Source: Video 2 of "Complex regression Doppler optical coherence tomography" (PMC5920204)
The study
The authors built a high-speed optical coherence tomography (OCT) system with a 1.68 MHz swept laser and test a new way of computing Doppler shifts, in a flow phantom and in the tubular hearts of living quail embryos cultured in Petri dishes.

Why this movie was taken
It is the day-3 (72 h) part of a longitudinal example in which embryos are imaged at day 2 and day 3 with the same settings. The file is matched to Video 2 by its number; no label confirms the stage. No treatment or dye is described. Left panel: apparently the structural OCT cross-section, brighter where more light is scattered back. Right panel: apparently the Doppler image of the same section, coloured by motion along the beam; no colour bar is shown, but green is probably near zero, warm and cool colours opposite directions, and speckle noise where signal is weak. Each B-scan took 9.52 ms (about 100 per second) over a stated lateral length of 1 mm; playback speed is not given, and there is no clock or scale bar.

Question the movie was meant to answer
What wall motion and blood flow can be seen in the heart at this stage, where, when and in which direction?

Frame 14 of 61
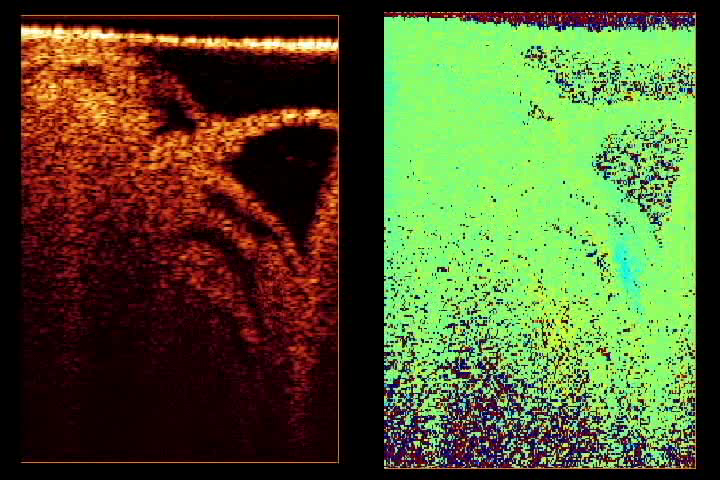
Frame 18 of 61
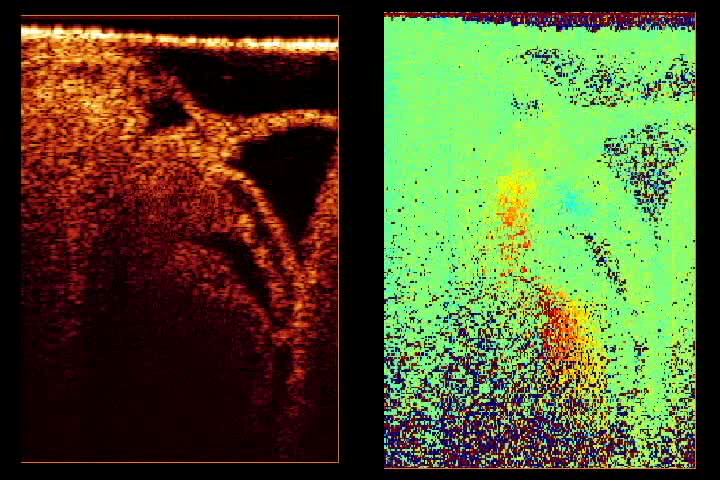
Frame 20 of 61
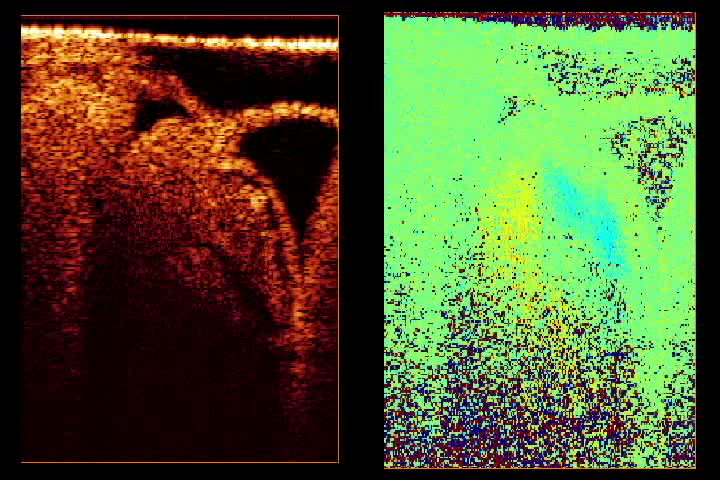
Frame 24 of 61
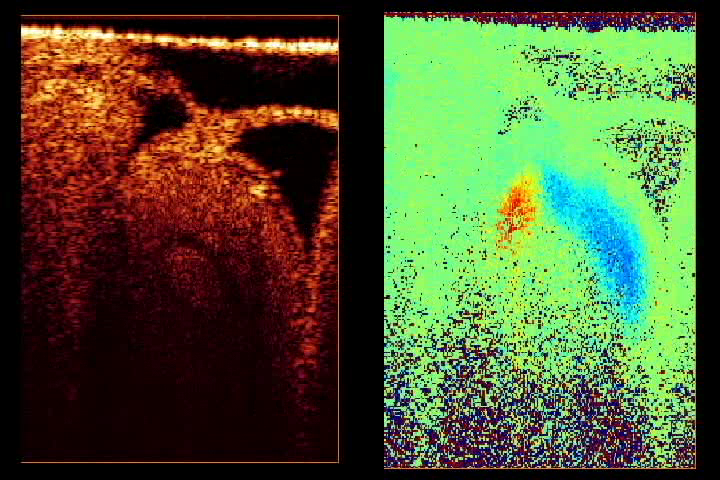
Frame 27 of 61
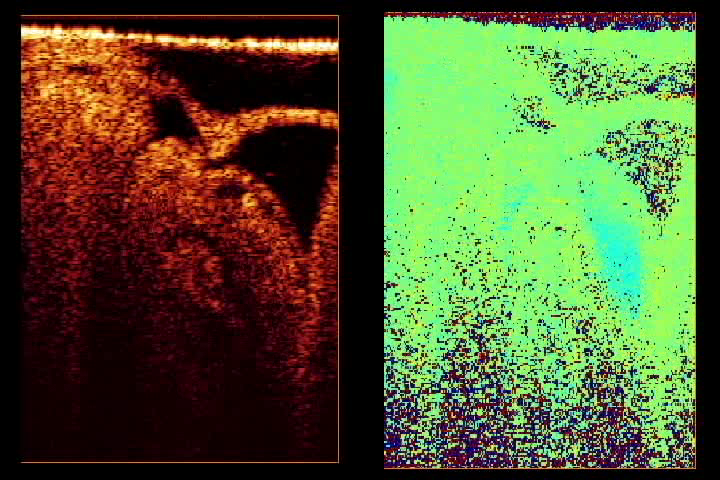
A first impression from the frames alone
The strong push has no matching deep stream, so its source may lie within the bend or shorter limb. Seen: during filling (18, 34, 49-50) the deep stream is at least as strong as the shorter limb's. It then fades, and when both limbs surge (7, 23, 38-40, 54-56) there is little or no coherent deep stream. Established: for an incompressible fluid in one tube, a push from further upstream should also move blood through the deep segment, if that segment stays in plane. Inference: the deep stream may be a filling jet (for example atrial), and the strong push may be ejection by the imaged segment itself, shut off from the deep inlet. This revises the notes, which put the driver upstream and out of view. Main rival: blood overlying the deep region dims it during the surge.

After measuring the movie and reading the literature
Embryonic quail heart fills, then ejects, as separate steps
In all four beats seen in one day-3 quail heart, blood streams in from a deep inlet first and the visible bend pushes it onward about a third of a beat later, when no more than a weak remnant of the deep stream can be detected; that the bend itself drives the push is likely but not proven.

What is not shown comes first: inlet closure, chamber identity and muscle activation cannot be tested in this single plane, and the wall-motion test of contraction came out mixed.

What is seen is firm. In one day-3 quail heart, each 16-frame beat contains two flow pulses. A deep stream peaks at frames 18, 34 and 49; the outer limb peaks at 23, 39 and 55, a lag of 5, 5 and 6 frames in 3 of 3 complete pairs. The shorter limb shows both pulses with a trough between. At filling the deep stream is faster along the beam than the shorter limb (0.35 v 0.23 of display range); at the surge it reads 0.04 v 0.30.

Shadowing was the serious rival. Blood does dim the deep region, and noise can read as zero, so green alone proves nothing. At the surge's own brightness, the filling stream would have been detected in 0.58 of pixels; 0.007 were found, in 4 of 4 surges, while about equally bright frames just after filling still gave 0.29-0.40. No displaced deep stream was found at the main threshold; a weak remnant remains at the lowest one. The first reader needs one correction: the deep stream mostly ends one to three frames before the surge.

That the bend ejects its own contents is the best inference. The lower edge of shorter-limb flow retreats toward the apex in 4 of 4 surges, with one backward step. The fluid space near the shorter limb enlarges at the surge in 4 of 4, as contraction would give, but it was already enlarging. The fluid space beside the outer limb stays small through the surge and regrows only later, so the outer limb is not contracting as it flows. A travelling contraction, or an inlet leaving the plane, is not excluded.

On day 2 (Video 1) filling and outer flow also alternate, but the lower limb reverses briefly in 3 of 3 surges; day 3 shows no reversal. Planes may differ, so this is a lead only.

The source paper prints the deep inflow (Fig. 7b) and the surge without it (Fig. 6b) in separate figures and, in the text read, does not discuss their timing. The nearest known work, in HH25 chick, describes AV inflow in diastole and a collapsed AV junction in systole, and a review describes the AV canal as a sphincter. This is expected biology, clearly shown in one more heart.

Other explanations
1. Overlying blood hides a continuing deep stream. For: deep brightness falls, and noise in this display reads as zero or extreme, so green is not proof of still blood. Against: predicted 0.58, observed 0.007; about equally bright frames show 0.29-0.40. Multiple scattering was not modelled. 0.08.
2. The inlet leaves the plane or turns across the beam during the surge. For: large wall motion, fixed plane, axial velocity only. Against: no displaced stream; the stretch nearer the surface also slows. Cannot be run from one plane; 0.12.
3. One upstream push along an open in-plane tube. Against: the deep pulse leads by a third of a beat and is nearly gone at the push. 0.05.
4. A travelling contraction along one tube rather than discrete chambers. For: deep-to-shallow order, retreating edge, late outer-limb wall motion. Against: two distinct pulses in the shorter limb. This overlaps the best explanation and the movie cannot separate them.

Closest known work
Nearest: PMC6889516 (opened), HH25 chick by ultrasound and flow simulation: inflow jet through the AV junction in diastole, collapsed AV junction in systole (cited there), then outflow. Same sequence; older stage, another species and method. What is left as new: only a day-3 quail example by Doppler OCT, with the deep-to-outer lag (about a third of a beat) seen in one section.
PMC6463132 (opened): review; AV canal and outflow act as sphincters, sequential chamber contraction sets direction. Principle the same.
PMC3402486 (opened): HH18 chick Doppler OCT of the outflow tract; opens during ventricular ejection, closes to prevent backflow. Outlet rather than inlet.
PMC7403774 (opened): E9.25 mouse 4D Doppler OCT; local pushing and suction in ventricles. Different species.
PMC4173643 (opened): review; AV cushions in early avian hearts limit regurgitation.

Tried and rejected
Median colour in a fixed deep box: not decisive, because noise also reads as zero; replaced by brightness-matched detection. Displaced deep stream: none at threshold 0.15, weak remnant at 0.10. Wall motion as proof of contraction: mixed, not conclusive; a fixed-row wall-edge trace was clipped at its search limit at row 140 and often at rows 160 and 180, so it was not used. Dark-band area was uninformative because it mixes shadow and tissue. Absolute time: 16 frames at 9.52 ms would be about 6.6 beats per second, which looks too fast for this stage (established knowledge), so displayed frames may be subsampled. Absolute speed: no colour bar in the movie.

